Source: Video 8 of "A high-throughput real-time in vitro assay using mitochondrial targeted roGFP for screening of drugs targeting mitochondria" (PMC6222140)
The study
The authors make human cancer cell lines stably expressing mt-roGFP, a redox sensor in mitochondria, and test it as a live readout of mitochondrial damage by drugs.

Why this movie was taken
It is one of two short-interval movies (Videos 8 and 9, sharing one caption) of U2OS osteosarcoma cells given CCCP and valinomycin respectively, which the paper calls ETC modulators. By order this one should be CCCP, but no drug name is visible in the frames seen, so this is unsure. The dose is not stated for the movie. Cells were stained with TMRM (red; reports mitochondrial membrane potential) and kept in 10 nM TMRM. Three panels show the same field: left, apparently a merge of green mt-roGFP and red TMRM over a grey transmitted-light image; middle, TMRM; right, the mt-roGFP 405/488 ratio in false colour (higher ratio = more oxidised; no colour key visible, probably blue low, red high). Probably confocal; every 2 min for about 2 h, clock in each panel. Scale bar value unreadable.

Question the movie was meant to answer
How do mitochondrial membrane potential and mt-roGFP ratio change over time in the same cells after the compound is added?

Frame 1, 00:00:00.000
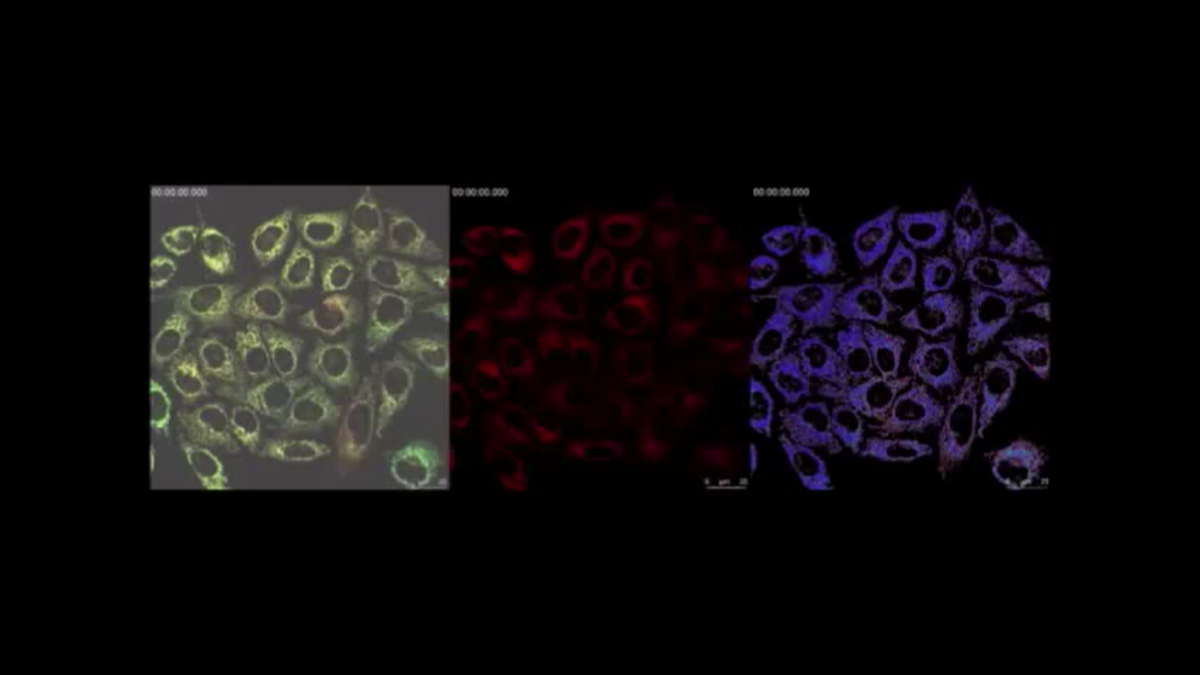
These U2OS cells carry mitochondria packed around the nucleus and thinning toward the cell edge, with nuclei left dark by both probes. Respiratory-chain complexes normally pump protons out of the matrix, making it electrically negative, and TMRM, a cation, accumulates there in proportion to that voltage. mt-roGFP sits in the same matrix and in other systems equilibrates with the glutathione pool through glutaredoxins, so its 405/488 ratio rises as the matrix oxidises. The two are linked because the proton gradient helps regenerate NADPH, through the transhydrogenase NNT (PMC5742237), which keeps glutathione reduced. The compound, probably the protonophore CCCP, should let protons leak back and collapse the voltage; the test is whether redox state follows.

At time zero most cells look energised and reduced: TMRM is held in the perinuclear mitochondria and overlaps mt-roGFP, while the ratio is low almost everywhere. TMRM varies between neighbours, reflecting differences in potential, mitochondrial mass or dye loading. Two cells show TMRM with little mt-roGFP, probably low expressers. A rounded cell at the colony's edge has weak TMRM and patches of higher ratio, which may mean prior stress, but several well-spread cells in the lower interior and on the same flank start equally high, and cells on the opposite flank start lowest. These starting differences may be biological or may come from uneven optics across the field. Whether the compound is already present cannot be told from this frame.

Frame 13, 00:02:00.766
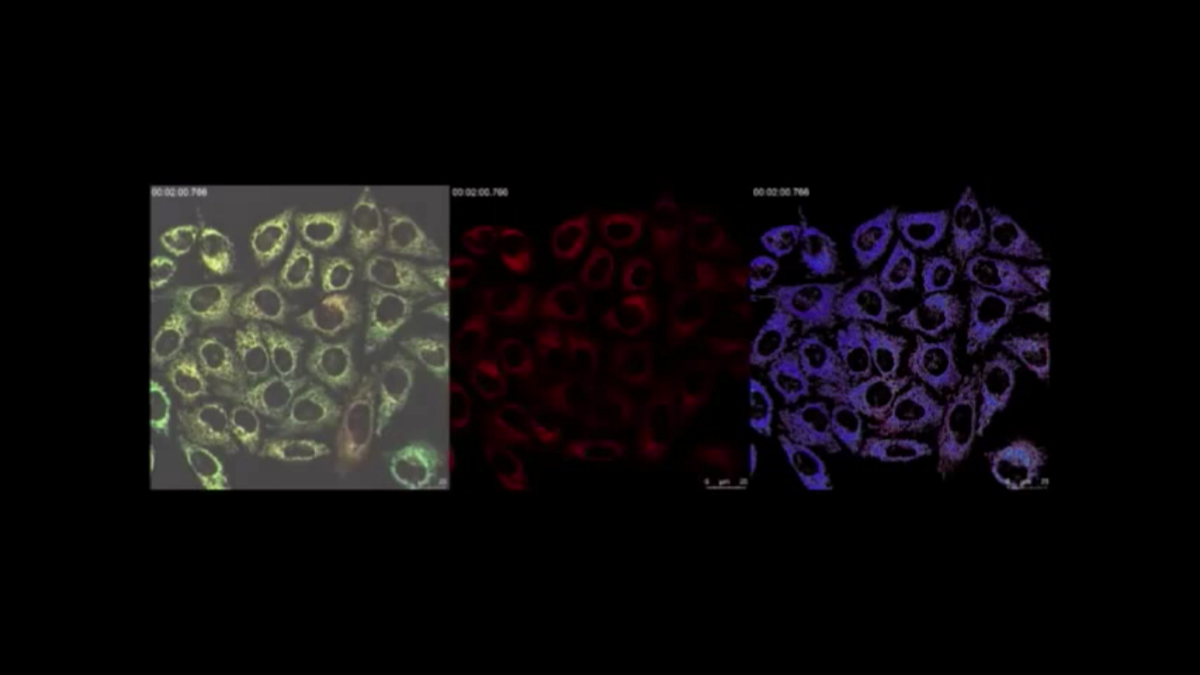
The cells hold both their mitochondrial voltage and their matrix redox state over these two minutes. TMRM stays concentrated in the same perinuclear mitochondria, with the same bright and dim neighbours, and the mt-roGFP ratio remains low in nearly all cells, with only small speckled differences that do not amount to oxidation. The mitochondrial networks keep their layout too, with no visible fragmentation or swelling at this resolution.

This steadiness is informative because in other cells an effective dose of CCCP usually depolarises mitochondria within seconds to a few minutes, releasing TMRM into the cytosol. So either the compound has not yet been added or reached the cells, or its dose is low enough for faster proton pumping to offset the leak; the frames cannot separate these. The rounded cell at the colony's edge still combines weak TMRM with a raised ratio, so its state was not a momentary fluctuation.

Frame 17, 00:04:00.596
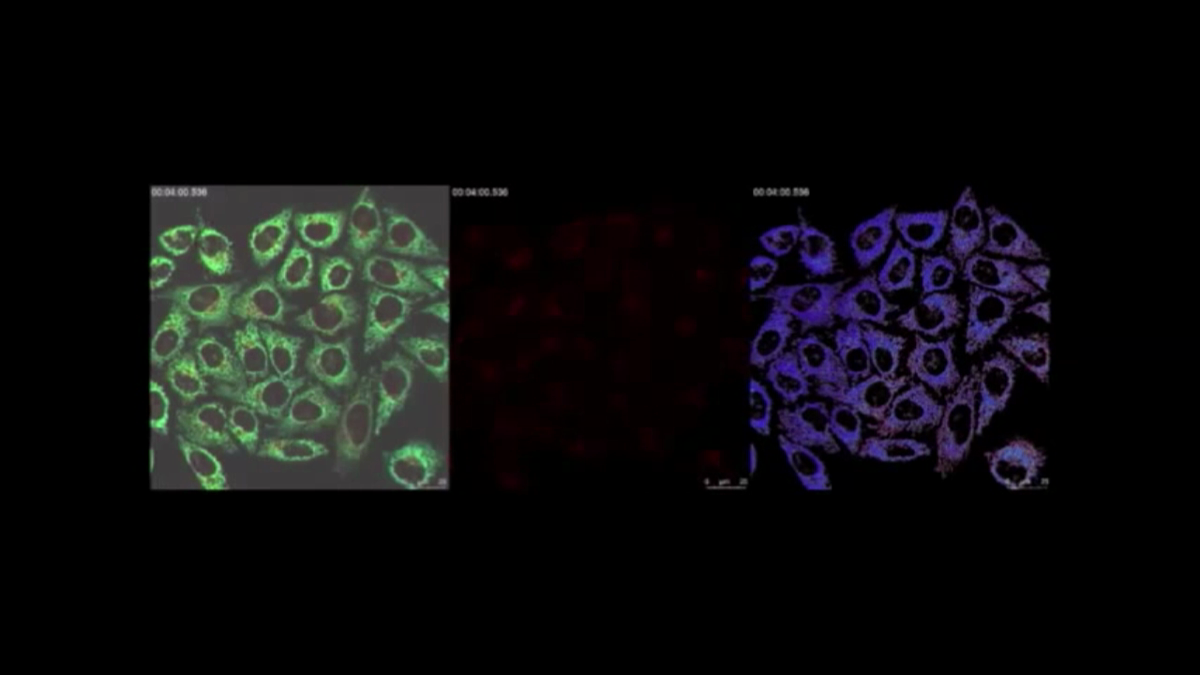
The cells lose much of their mitochondrial voltage almost together: within one two-minute interval TMRM around the nuclei drops by roughly 60% across the colony, leaving only faint patches. Some patches lie where the dye was strongest before, but others now sit over nuclei, and on average the perinuclear mitochondria are hardly brighter than the nuclei they surround. The sharp mt-roGFP networks remain, so neither focus drift nor mitochondrial loss explains the drop. Without the voltage, the matrix can no longer retain the cation, and TMRM leaks into the cytosol and nucleus and then out of the cell. A protonophore such as CCCP would act this way, but valinomycin can also depolarise mitochondria by letting potassium in, so the drop does not identify the drug. The earlier steadiness now looks more like a period before the compound arrived than a tolerated low dose.

Redox state has not followed: the mt-roGFP ratio stays as low as before in nearly all cells, including the rounded edge cell, whose slightly higher ratio does not change. Reserves of NADPH and reduced glutathione probably buffer the matrix so far.

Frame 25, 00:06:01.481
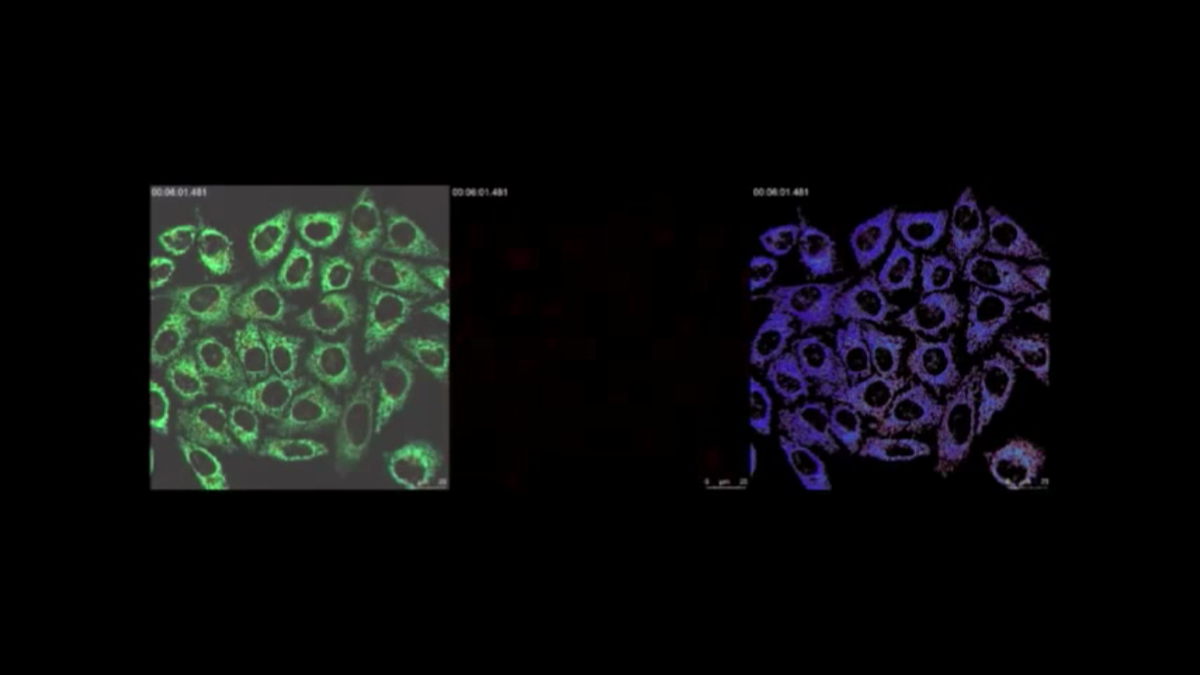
The cells are losing the last of their retained TMRM, finishing over these two minutes a decline whose larger part came in the previous interval. The faint patches fade nearly to background, lingering longest in a few cells that held them before, and none regains signal. This slower tail probably reflects dye already released from the matrix leaving across the plasma membrane, since the tint over many nuclei also weakens; mitochondria still depolarising could contribute. The lack of recovery suggests that neither faster proton pumping nor ATP synthase running in reverse is rebuilding a voltage TMRM can reveal, though a small one could hide below the display threshold.

The matrix redox state still holds: the mt-roGFP ratio remains low in most cells, with changes no larger than its speckled flicker. At least two minutes of strong depolarisation has therefore not caused clear oxidation, consistent with buffering by NADPH and glutathione. The networks keep their perinuclear layout, although fine fragmentation could go unresolved.

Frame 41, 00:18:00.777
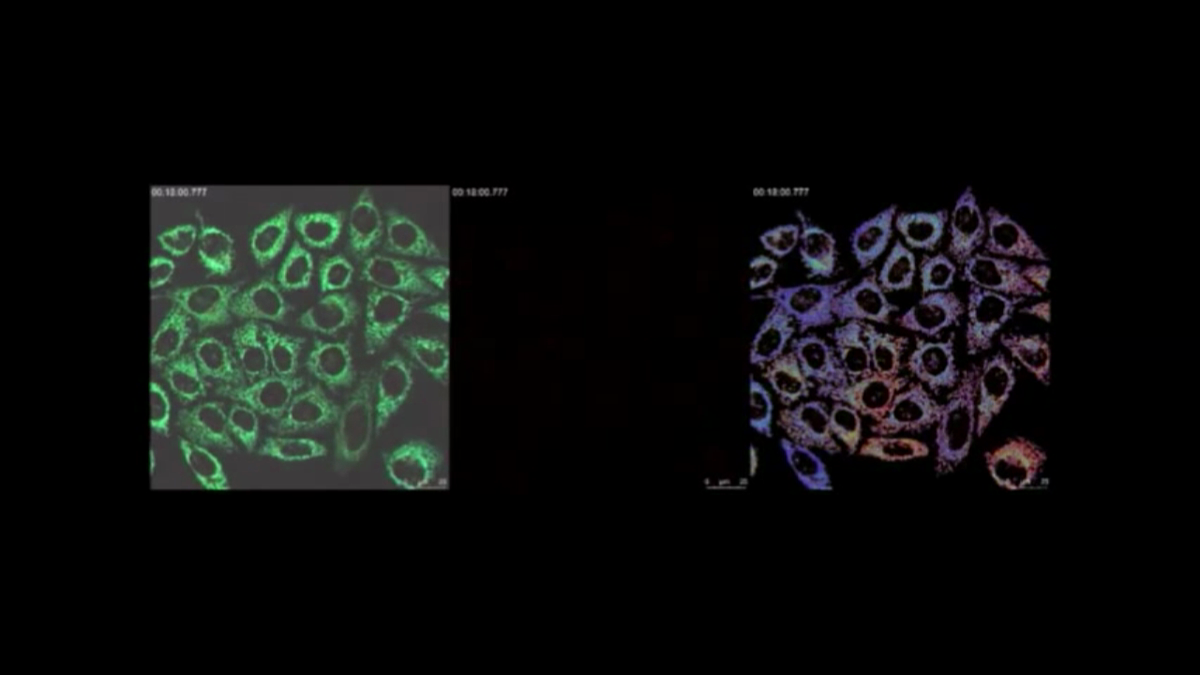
The cells' mitochondrial matrix is now oxidising, minutes after the voltage fell. The mt-roGFP ratio has risen across the colony by clock 12 min and climbs further by 18 min, so this is a sustained trend beyond the earlier flicker. TMRM shows no recovery throughout, and the lag favours oxidation following depolarisation rather than causing it.

Probably the lost proton gradient deprives the transhydrogenase NNT of its drive to make NADPH, while uncoupled respiration, if this is CCCP, would drain NADH. Glutathione reduction would then fall behind normal peroxide production; extra superoxide could also contribute. CCCP also appears to react with thiols, which blunt its uncoupling in isolated mitochondria (PMC6616877), so some direct loss of glutathione is possible. Without an untreated control, oxidation by the imaging light cannot be excluded.

Every cell that can be followed shifts upward, but from different starting points. The rounded edge cell, an elongated cell at the colony's lower edge and one inside the colony are now the most oxidised, and they were among the less reduced at the start; cells that began most reduced mostly still trail. Unequal antioxidant reserves may explain this, as may uneven optics. The perinuclear networks persist, so the cells show oxidation without gross mitochondrial collapse.

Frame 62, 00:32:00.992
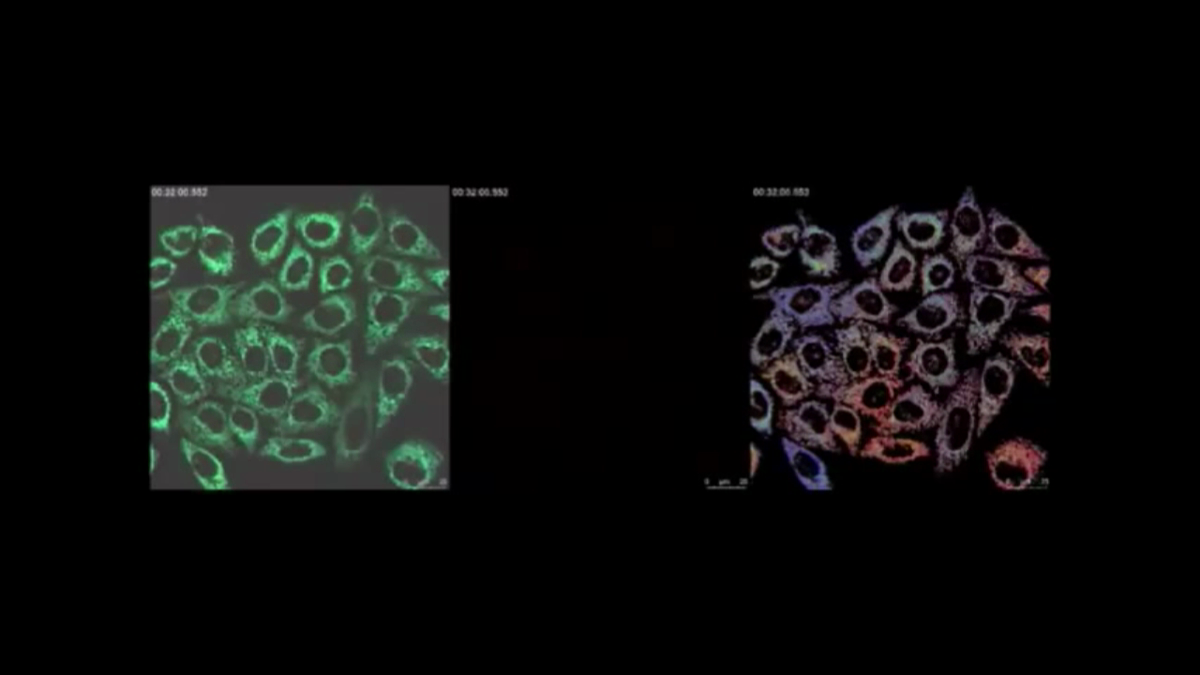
The cells keep oxidising their mitochondrial matrix, without reversal but more slowly than before, while TMRM stays at background. The mt-roGFP ratio still rises across most of the colony, yet its displayed shift over these 14 minutes is only about two-fifths of that seen between 6 and 18 min. Cells that were still fairly low at 18 min, such as those along the upper edge, now reach intermediate values, and a closely paired couple near the centre, already intermediate, goes a little higher. A rise that starts fast and then decelerates fits a glutathione pool moving toward a new, more oxidised balance once NADPH supply, as is likely, lags peroxide removal; it could also mean that the sensor approaches the top of its range in the leading cells.

The cells largely keep their order: the rounded, elongated and interior cells that led are now more oxidised still, whereas a spindle-shaped cell at the lower edge and a broad cell on the left flank stay comparatively low although they rise too. This persistence points to lasting differences in antioxidant capacity, metabolism or drug response, or to a fixed optical difference across the field. Cumulative light oxidation remains possible, since cells could also differ in their sensitivity to it.

The perinuclear networks persist, although slight softening of the image prevents judging fragmentation.

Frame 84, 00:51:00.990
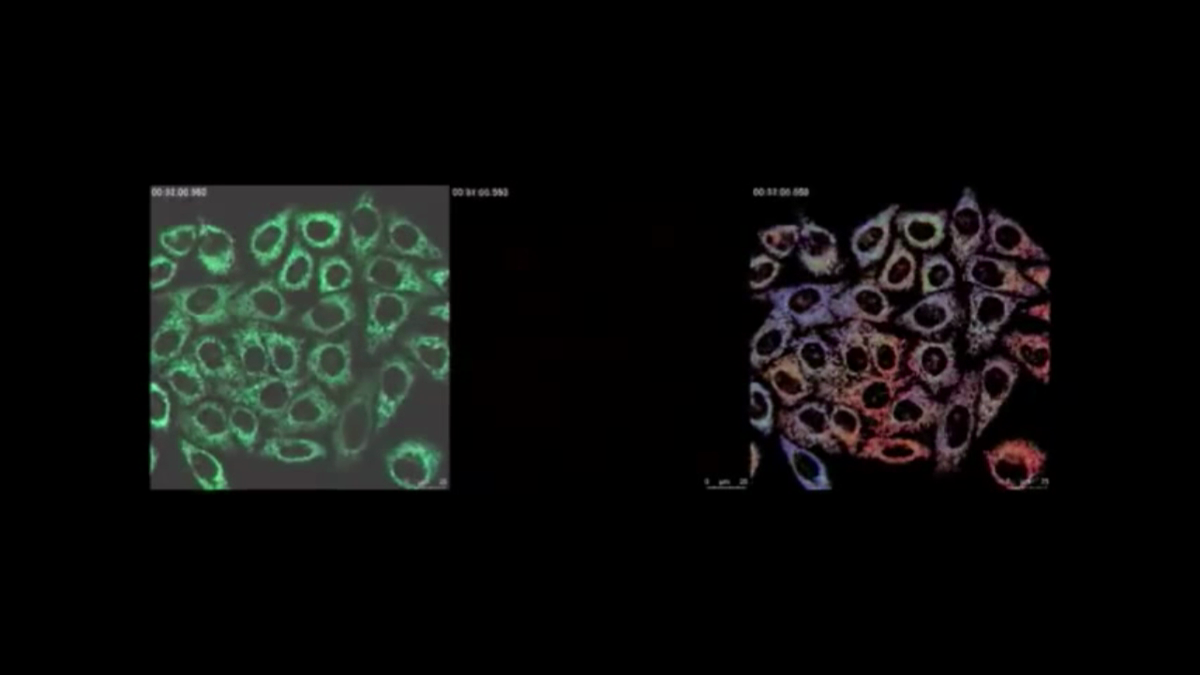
The cells appear to be settling into a new, more oxidised matrix state, with only a small further rise since the previous frame. The rounded cell, the elongated lower cell and the interior cell become slightly more oxidised, as do a few cells at the colony's far edge, while much of the colony stays at intermediate ratios. This slowing suggests that glutathione reduction is coming back into balance with oxidation at a higher set point. The clock digits are too blurred to give a rate.

Mitochondrial voltage still shows no recovery, as TMRM stays at background. The spindle-shaped cell and the broad cell on the left flank remain the least oxidised, but they have also moved well away from their own starting ratios, by about as much as several neighbours that now look more oxidised. Loss of the potential is therefore followed by oxidation in them too; what sets them apart is mainly a lower starting point. They probably still make some NADPH by routes that need no proton gradient, such as mitochondrial isocitrate dehydrogenase 2 (PMC10337-type assays aside, its role in glutathione reduction is known from other work) or malic enzyme. Perinuclear mt-roGFP networks persist, and no cell visibly detaches or collapses.

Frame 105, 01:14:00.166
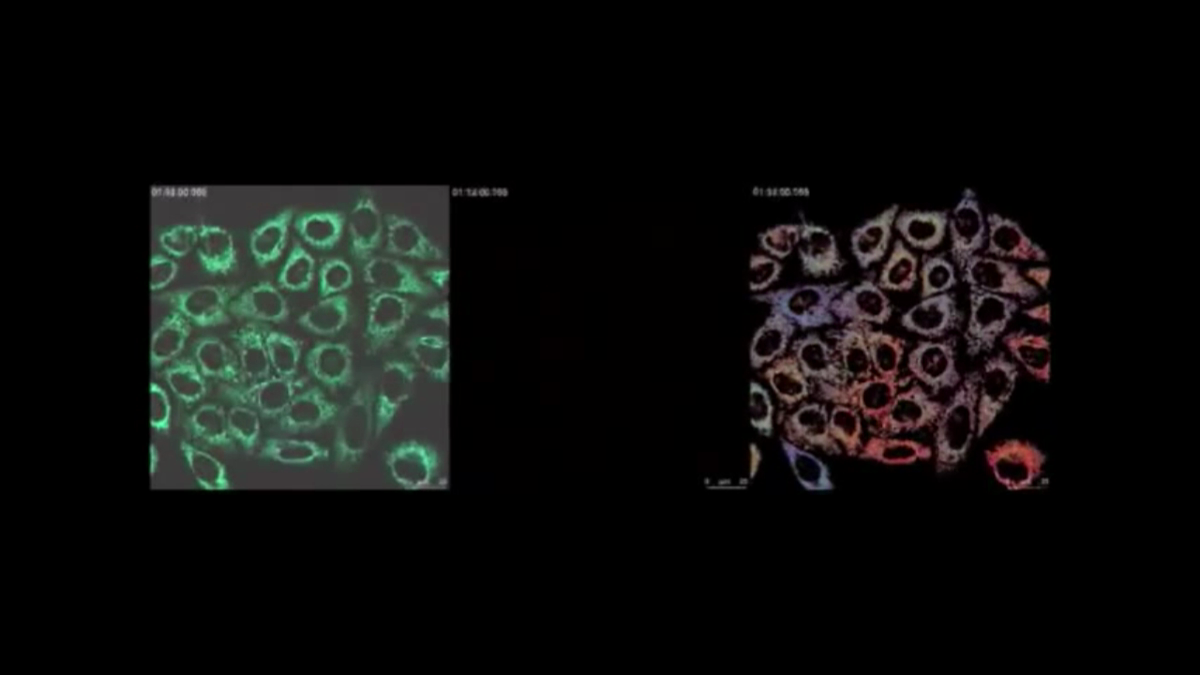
One cell at the colony's edge, next to the rounded one, rearranges its mitochondria: its mt-roGFP ring fades along one side of the nucleus, leaving a cap at one pole and a dense clump at the other. Transport along microtubules toward one side, thinning of the cell there, or a local change of focus could each do this. Its ratio barely changes, so the rearrangement comes without a burst of matrix oxidation. In a few central cells the networks also look more granular, which could be fragmentation, but focus or image sharpness could explain it.

The rest of the colony drifts slightly toward a more oxidised matrix. The small rise is shared: the rounded and interior leaders take part about as much as the laggards, and the spindle-shaped cell moves up at least as much as the broad cell on the left flank. Both of these remain the least oxidised. The leaders may be near a redox balance, or their sensor may be nearly fully oxidised; without a calibration these look alike. Video compression makes the exact timing of the rise unreliable. TMRM shows no recovery, and cells stay attached.

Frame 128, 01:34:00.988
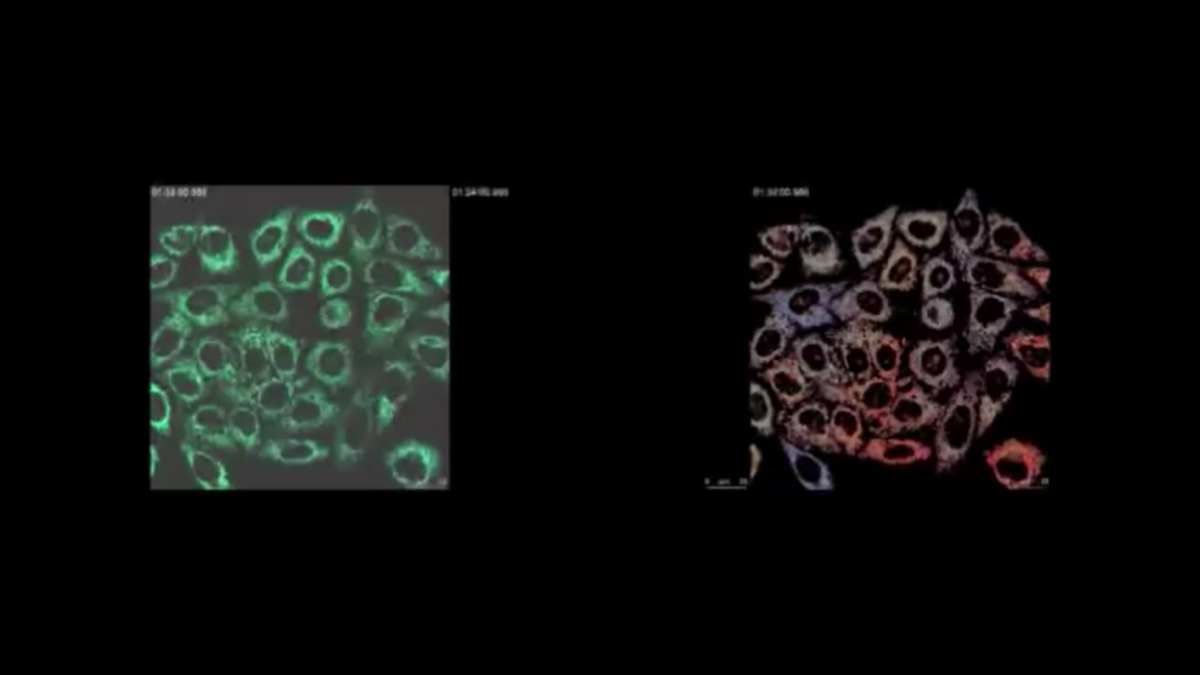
One cell in the upper interior of the colony pulls in its edges and rounds up, the first to lose its spread shape since mitochondrial voltage collapsed. It is one of the two that began with TMRM but little mt-roGFP. Still spread at 74 min, it is half contracted in the next image shown and round by now, so the change takes no more than about 20 minutes. Its mt-roGFP network condenses from a spread, perinuclear pattern into a compact ball, and the dark nuclear area shrinks and becomes partly covered. Actomyosin contraction with loss of adhesion probably drives this, but the frames cannot tell early cell death from entry into mitosis: neither blebbing nor condensed chromosomes can be resolved. Its mt-roGFP ratio was only intermediate and does not change as it rounds, so strong matrix oxidation did not precede the rounding. The most oxidised cells keep their shape, which argues against matrix oxidation alone causing it.

Elsewhere the colony is near a plateau: ratios barely move, the spindle-shaped cell still edges up, it and the broad left cell stay the least oxidised, and TMRM shows no recovery. The edge cell beside the rounded one keeps its mitochondria clumped at one pole. The oxidised state therefore persists in most cells without widespread detachment.

